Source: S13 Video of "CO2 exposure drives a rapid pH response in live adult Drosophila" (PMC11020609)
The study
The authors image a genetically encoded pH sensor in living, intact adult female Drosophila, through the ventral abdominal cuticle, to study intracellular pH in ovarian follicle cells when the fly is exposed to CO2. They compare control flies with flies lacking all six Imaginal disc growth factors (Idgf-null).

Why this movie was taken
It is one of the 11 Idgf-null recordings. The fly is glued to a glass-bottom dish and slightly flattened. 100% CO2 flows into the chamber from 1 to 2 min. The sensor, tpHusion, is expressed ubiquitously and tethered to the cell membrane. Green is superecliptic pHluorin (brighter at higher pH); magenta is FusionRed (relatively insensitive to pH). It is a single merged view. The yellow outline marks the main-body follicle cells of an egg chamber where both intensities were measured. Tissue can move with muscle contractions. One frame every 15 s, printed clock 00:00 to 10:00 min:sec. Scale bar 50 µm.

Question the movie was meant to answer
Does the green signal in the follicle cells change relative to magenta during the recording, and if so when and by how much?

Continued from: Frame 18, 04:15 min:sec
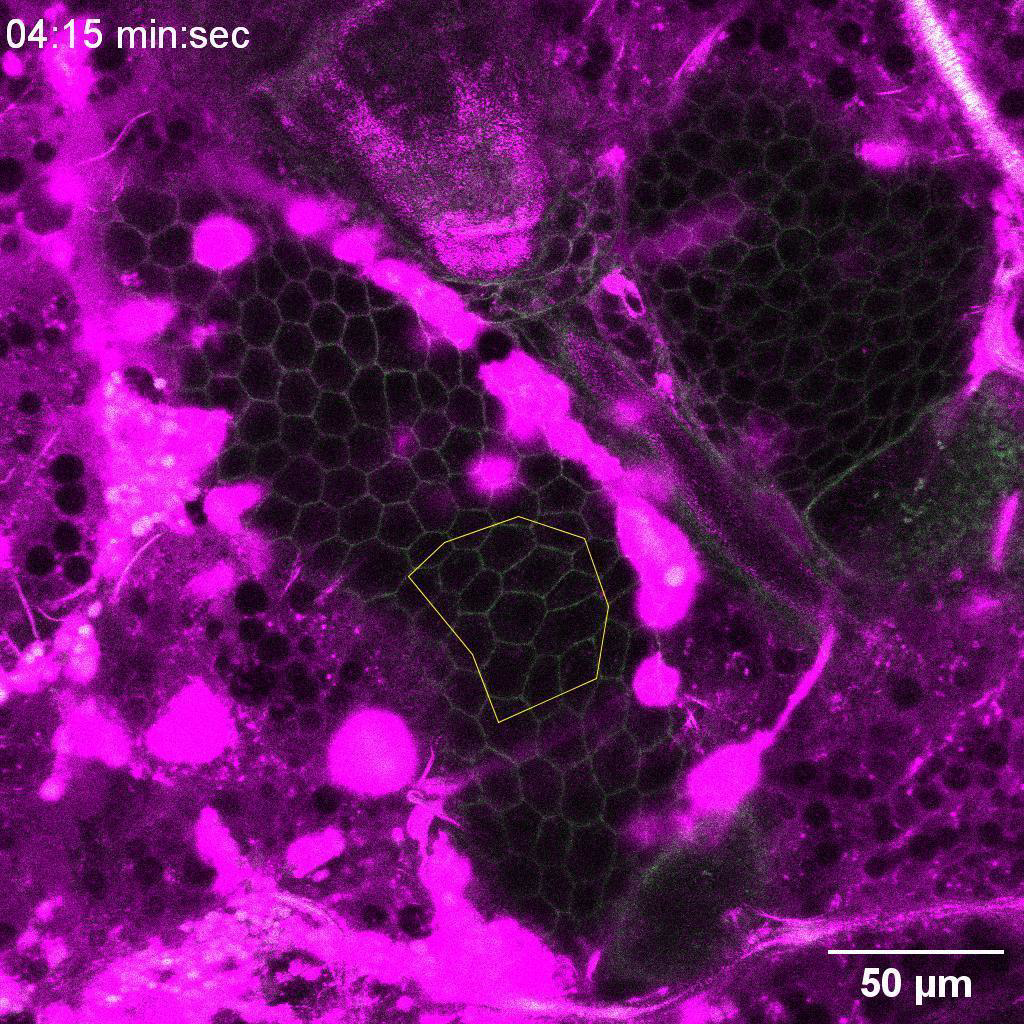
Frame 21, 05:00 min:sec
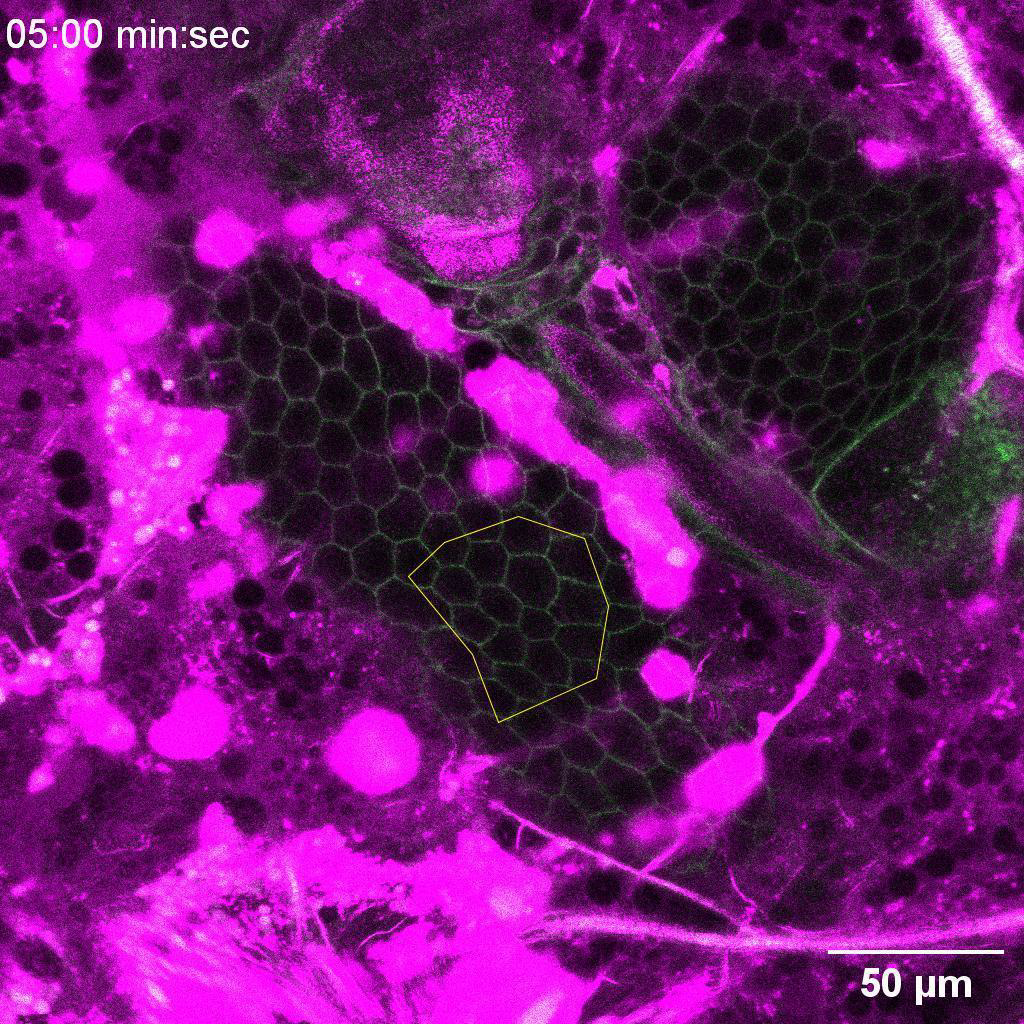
The follicle cells continue to climb back toward their resting pH, with no sign of a stall. PHluorin along their borders strengthens in small steps, so by 05:00 the meshes of both egg chambers look green rather than grey. Relative to FusionRed, the outlined cells are back at about their pre-CO2 level and the second chamber at roughly 80-90% of it, although pHluorin by itself is still some 20-30% below its starting strength. The gain persists while tissue moves back and forth, and it appears in the less disturbed egg chamber too, which favours continuing CO2 washout and proton removal over refocusing. The probable germline brightens by a similar proportion.

Muscle has clearly resumed contracting, two and a half minutes after CO2 ended. The lower fibre straightens by 04:30, and a taut strand slides over the lower follicular sheet, largely fades from view at 04:45 and returns at 05:00. Such reversals suggest repeated contraction and relaxation; the oval compartment beyond the outlined chamber's mesh is still grazed at 04:45 and gone at 05:00. The strand's side branches make trachea likelier than muscle. The outlined cells now look smaller and more numerous, probably because the sheet slid or tilted.

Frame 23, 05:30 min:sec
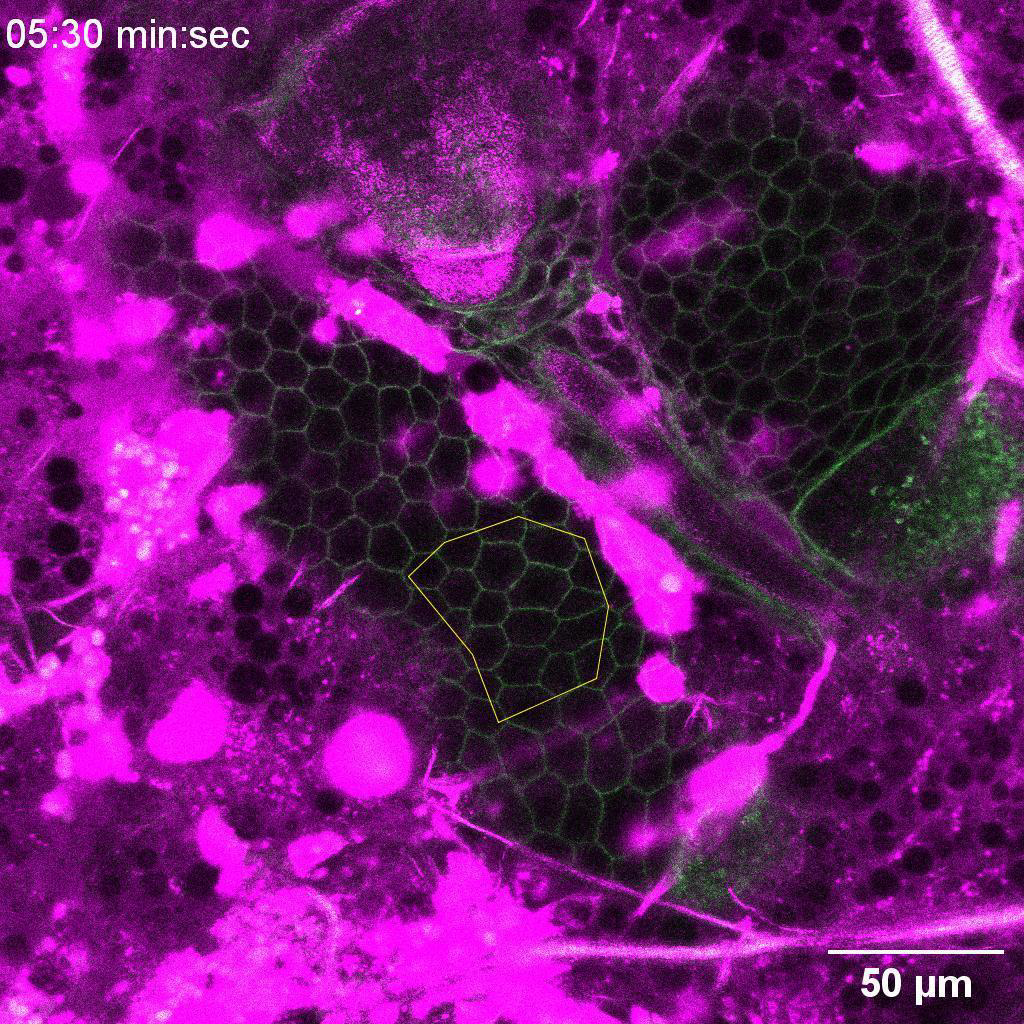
The follicle cells are still shedding their acid load. PHluorin along their borders gains about 10% in both egg chambers over these 30 s while FusionRed stays steady, so the small rise is real rather than a shift in depth. Relative to FusionRed, the outlined cells are now slightly above their pre-CO2 level and the second chamber is close to it. Slow gains at this point would fit most of the CO2 having been flushed out.

The probable germline beside the second egg chamber shows a fuller pHluorin haze. A similar granular, pHluorin-rich patch, out of view at 05:00, returns faintly at 05:15 and clearly by 05:30 at the far end of the outlined egg chamber. It was probably carried back into the optical plane as the chamber rolled, and its match to the first compartment supports a germline reading for both.

Muscle contraction continues: the bodies between the chambers shift by about 5-10 µm, the follicular sheet slides under an unchanged outline, and the striated-looking tissue below leaves the plane.

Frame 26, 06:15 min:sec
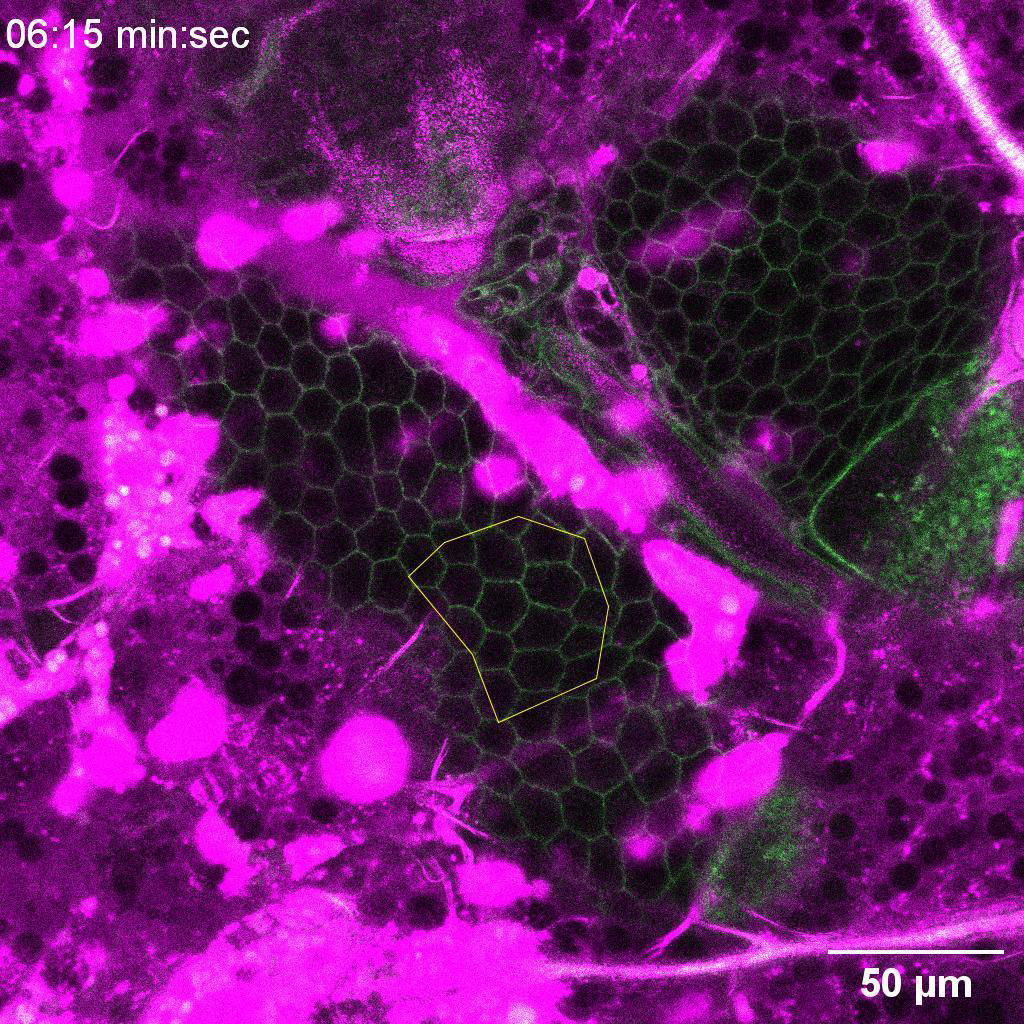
The follicle cells are probably still recovering, but slowly. Over these 45 s, pHluorin along their borders becomes slightly greener relative to FusionRed in both egg chambers. In the outlined cells the rise ends by 06:00 and 06:15 is no higher, while the second chamber, which lagged, is still gaining and has now reached about its pre-CO2 ratio. Most of the CO2 has probably been cleared, leaving little acid load to remove.

The probable germline beside the second chamber brightens further. At the far end of the outlined chamber, a smooth, curved pHluorin-rich boundary slides into the plane at 05:45, weakens by 06:00 and is gone by 06:15, leaving the granular patch. Boundary and granules together match the other compartment, strengthening the reading that both are large germline cells. Its coming and going reflects the chamber rolling, not pH.

Muscle contraction continues, with the largest step after 06:00: the FusionRed-rich bodies between the chambers shift by roughly 10-20 µm and now appear joined differently, probably by overlap.

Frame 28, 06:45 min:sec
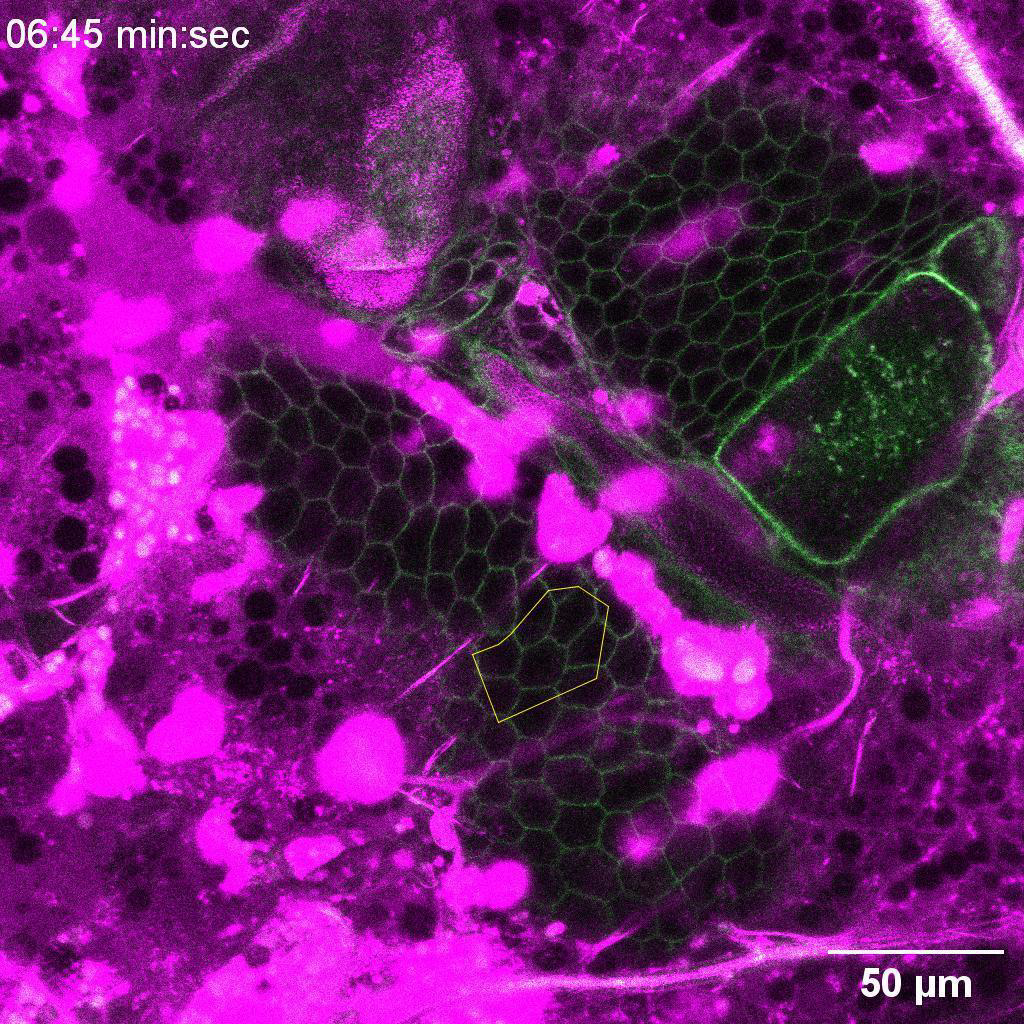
The ovary was pulled hard again while the follicle cells' pH stayed roughly where it was. Little moved until 06:30; then, within 15 s, both follicular sheets slid, the narrow tissue between the chambers was displaced by roughly 15-20 µm, and the FusionRed-rich bodies separated differently. Fibres near the body wall held their place, again favouring local muscle contraction. PHluorin borders in the outlined chamber look slightly fainter at 06:45, but the sheet tilted and the outline covers fewer cells, while the second chamber stays green, so renewed acidification is unlikely and any further recovery is small.

The roll brought a whole germline compartment of the second chamber into section: a closed, pHluorin-rich, sharp-cornered boundary about 80 by 50 µm, with central puncta and a second compartment at one corner. Large cells meeting at a corner beside the follicular sheet fit nurse cells better than a single oocyte. The outlined chamber's granular patch faded by 06:30 and then left the plane. Neither change need reflect pH.

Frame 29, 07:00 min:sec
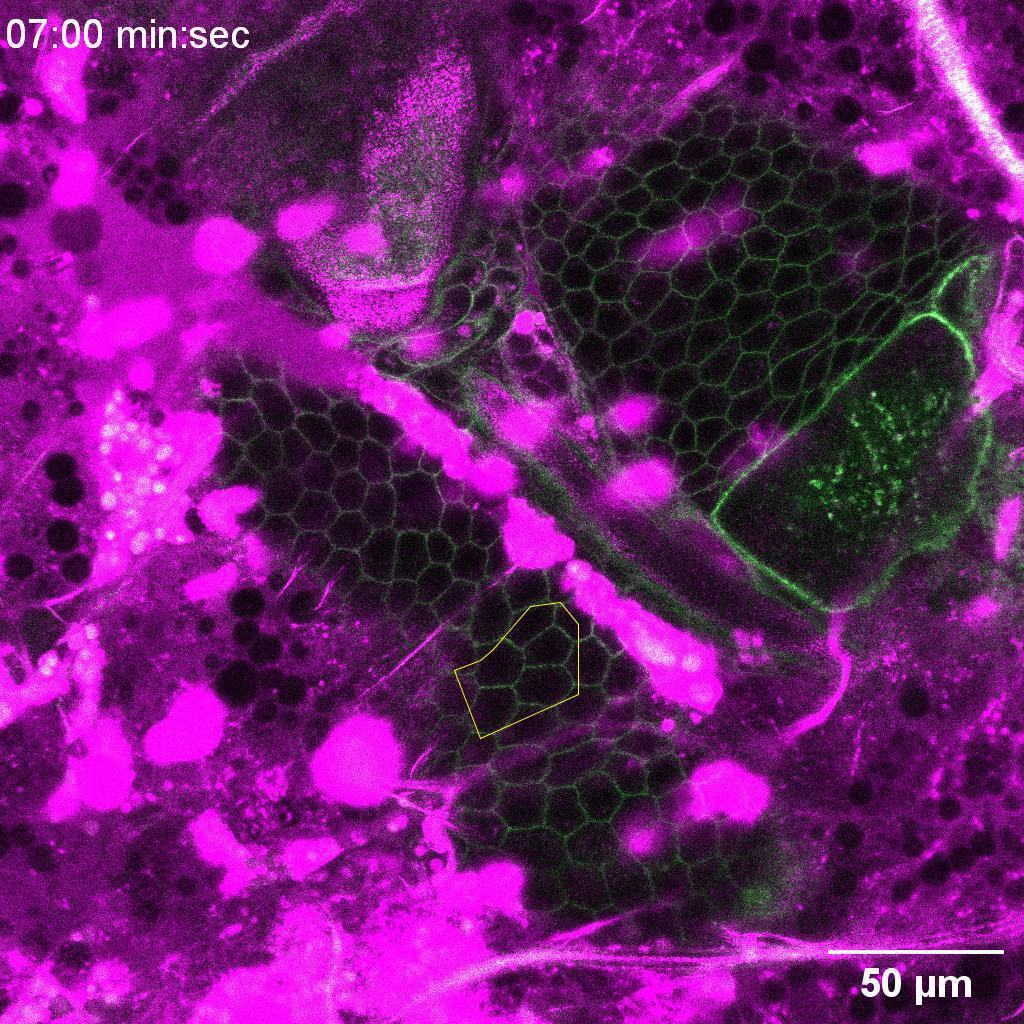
Ovarian muscle is still moving the egg chambers, while the follicle cells hold their recovered pH. The FusionRed-rich bodies between the chambers slid about 10-12 µm toward the outlined sheet and now lie as a nearly straight chain, while the second chamber's germline compartment shifted by a similar distance in a different direction. The body-wall fibre stayed nearly in place, so the two chambers are probably sliding past each other under local contraction.

The outlined cells' borders look crisper and slightly greener than at 06:45, with their outline shifted along with the sheet. This supports reading the 06:45 dimming as tilt rather than renewed acidification. The second chamber's mesh is about as green as before, so any further pH rise is too small to see.

A faint, granular pHluorin-rich patch reappears at the far end of the outlined chamber, as if the roll that carried it away has partly reversed. The germline compartment keeps its bright boundary and puncta.

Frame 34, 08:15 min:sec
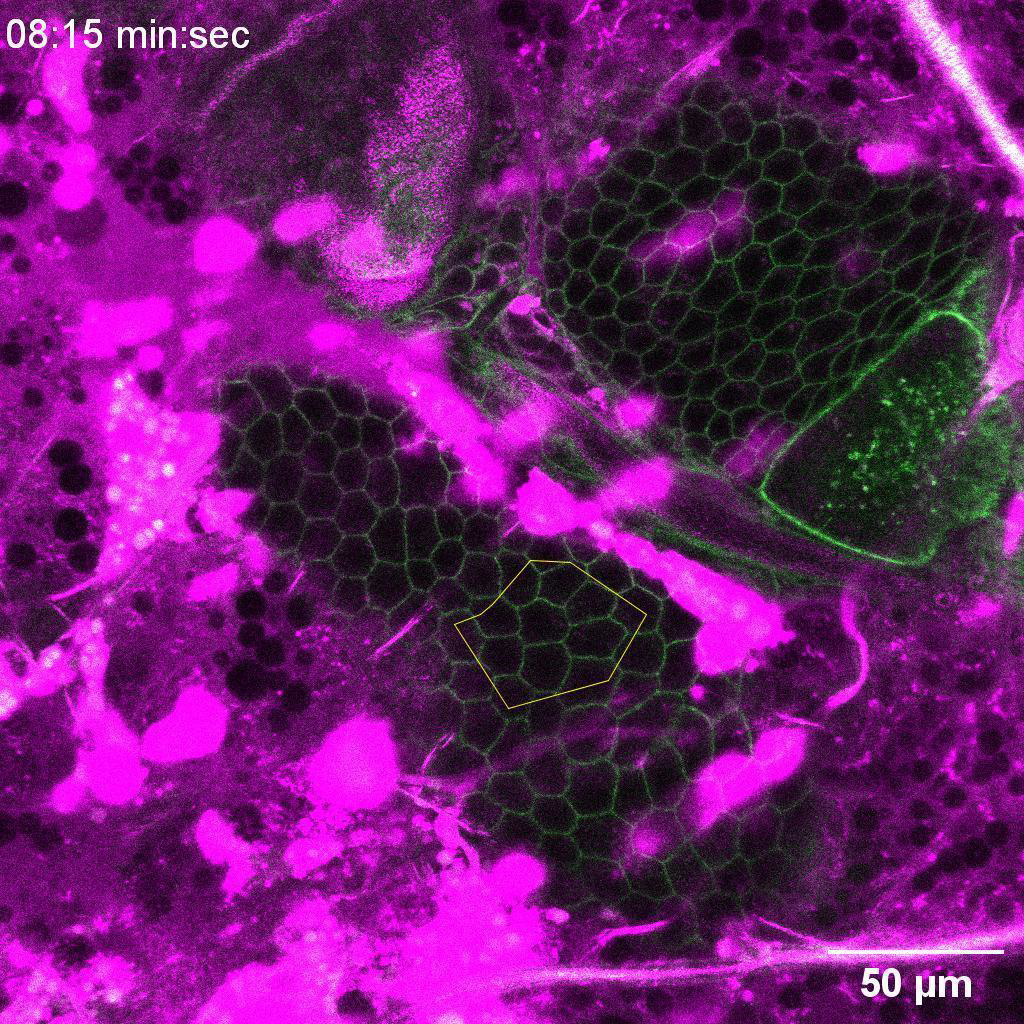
The follicle cells hold their recovered pH, with at most a few per cent of further gain. PHluorin keeps much the same strength relative to FusionRed along the borders of both egg chambers throughout these 75 s, even as the tissue moves, which suggests that acid production and removal are close to balance. PHluorin in both meshes is now about as strong as before CO2. Its ratio to FusionRed is somewhat above the starting value, but mainly because FusionRed is weaker, so this need not mean a higher pH.

Ovarian muscle works in bouts, as it does in isolated ovaries [PMC1526757]. After small back-and-forth shifts, the largest pull comes after 08:00: the FusionRed-rich bodies between the chambers and the second chamber's germline compartment move by roughly 10-20 µm while the body-wall fibre barely moves. The outlined sheet now lies flatter, its two patches of mesh nearly continuous, supporting the earlier view that it was bent or overlain, not torn. The enlarged outline samples more cells.

The outlined chamber's granular patch vanishes at 07:15, peaks at 07:30 and is gone by 08:15, fitting repeated rolling. A similar granular haze appears beside the germline compartment, probably a neighbouring cell grazed by the optical plane.

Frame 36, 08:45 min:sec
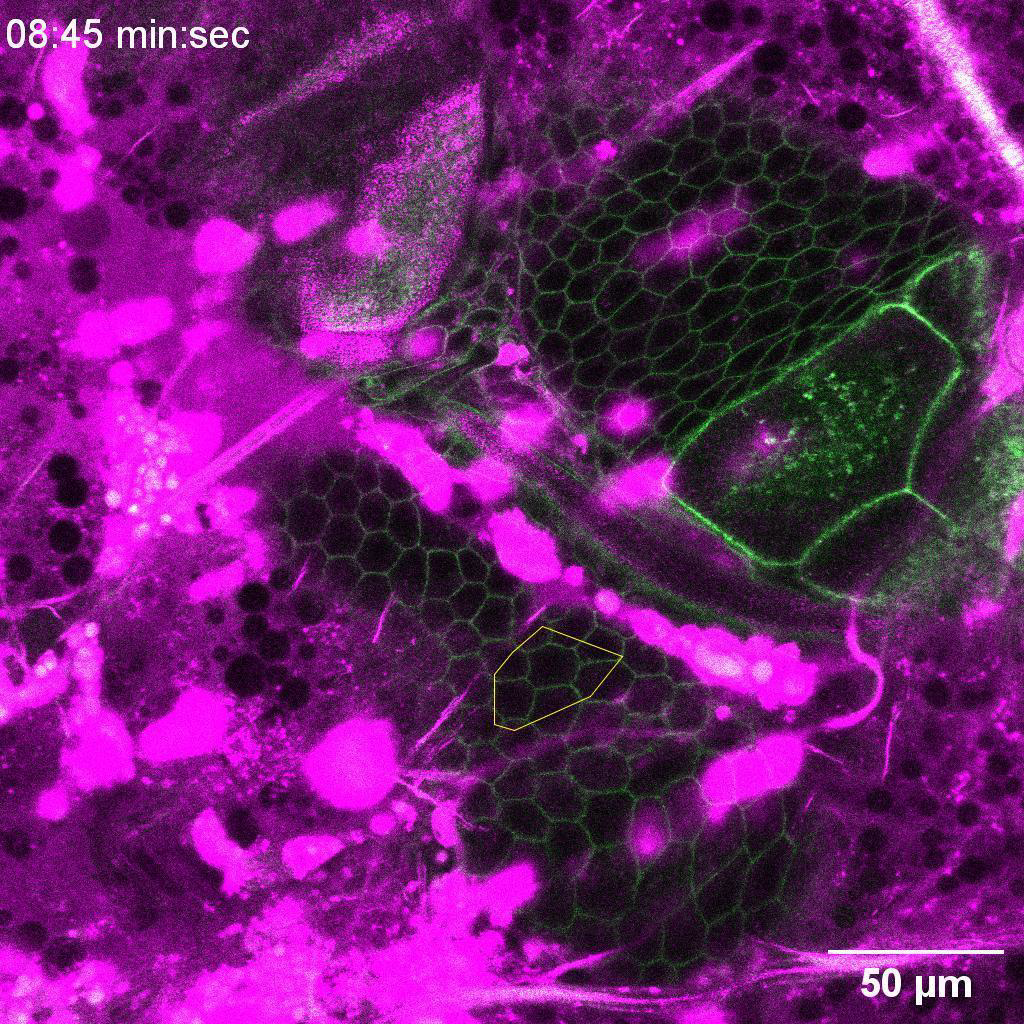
Ovarian muscle delivers another strong pull while the follicle cells appear to hold their recovered pH. Tissues shift only slightly until 08:30; by 08:45 the FusionRed-rich bodies between the chambers have moved roughly 10-15 µm and the outlined sheet has slid and tilted, narrowing its upper patch of mesh. The body-wall fibre barely moves, again pointing to local contraction. The outlined borders look slightly fainter, but the second chamber's mesh stays as green as before, so tilt is likelier than renewed acidification; the outline also samples fewer cells.

The roll brings more of the second chamber's germline into section. A large compartment, roughly 80 by 60 µm, now shares pHluorin-rich borders with neighbouring compartments, meeting them at several junctions. This supports reading the earlier haze as a grazed neighbour, and a cluster of large, abutting cells favours nurse cells over a single oocyte. The brighter, wider boundary therefore mainly reflects geometry, not a pH rise.

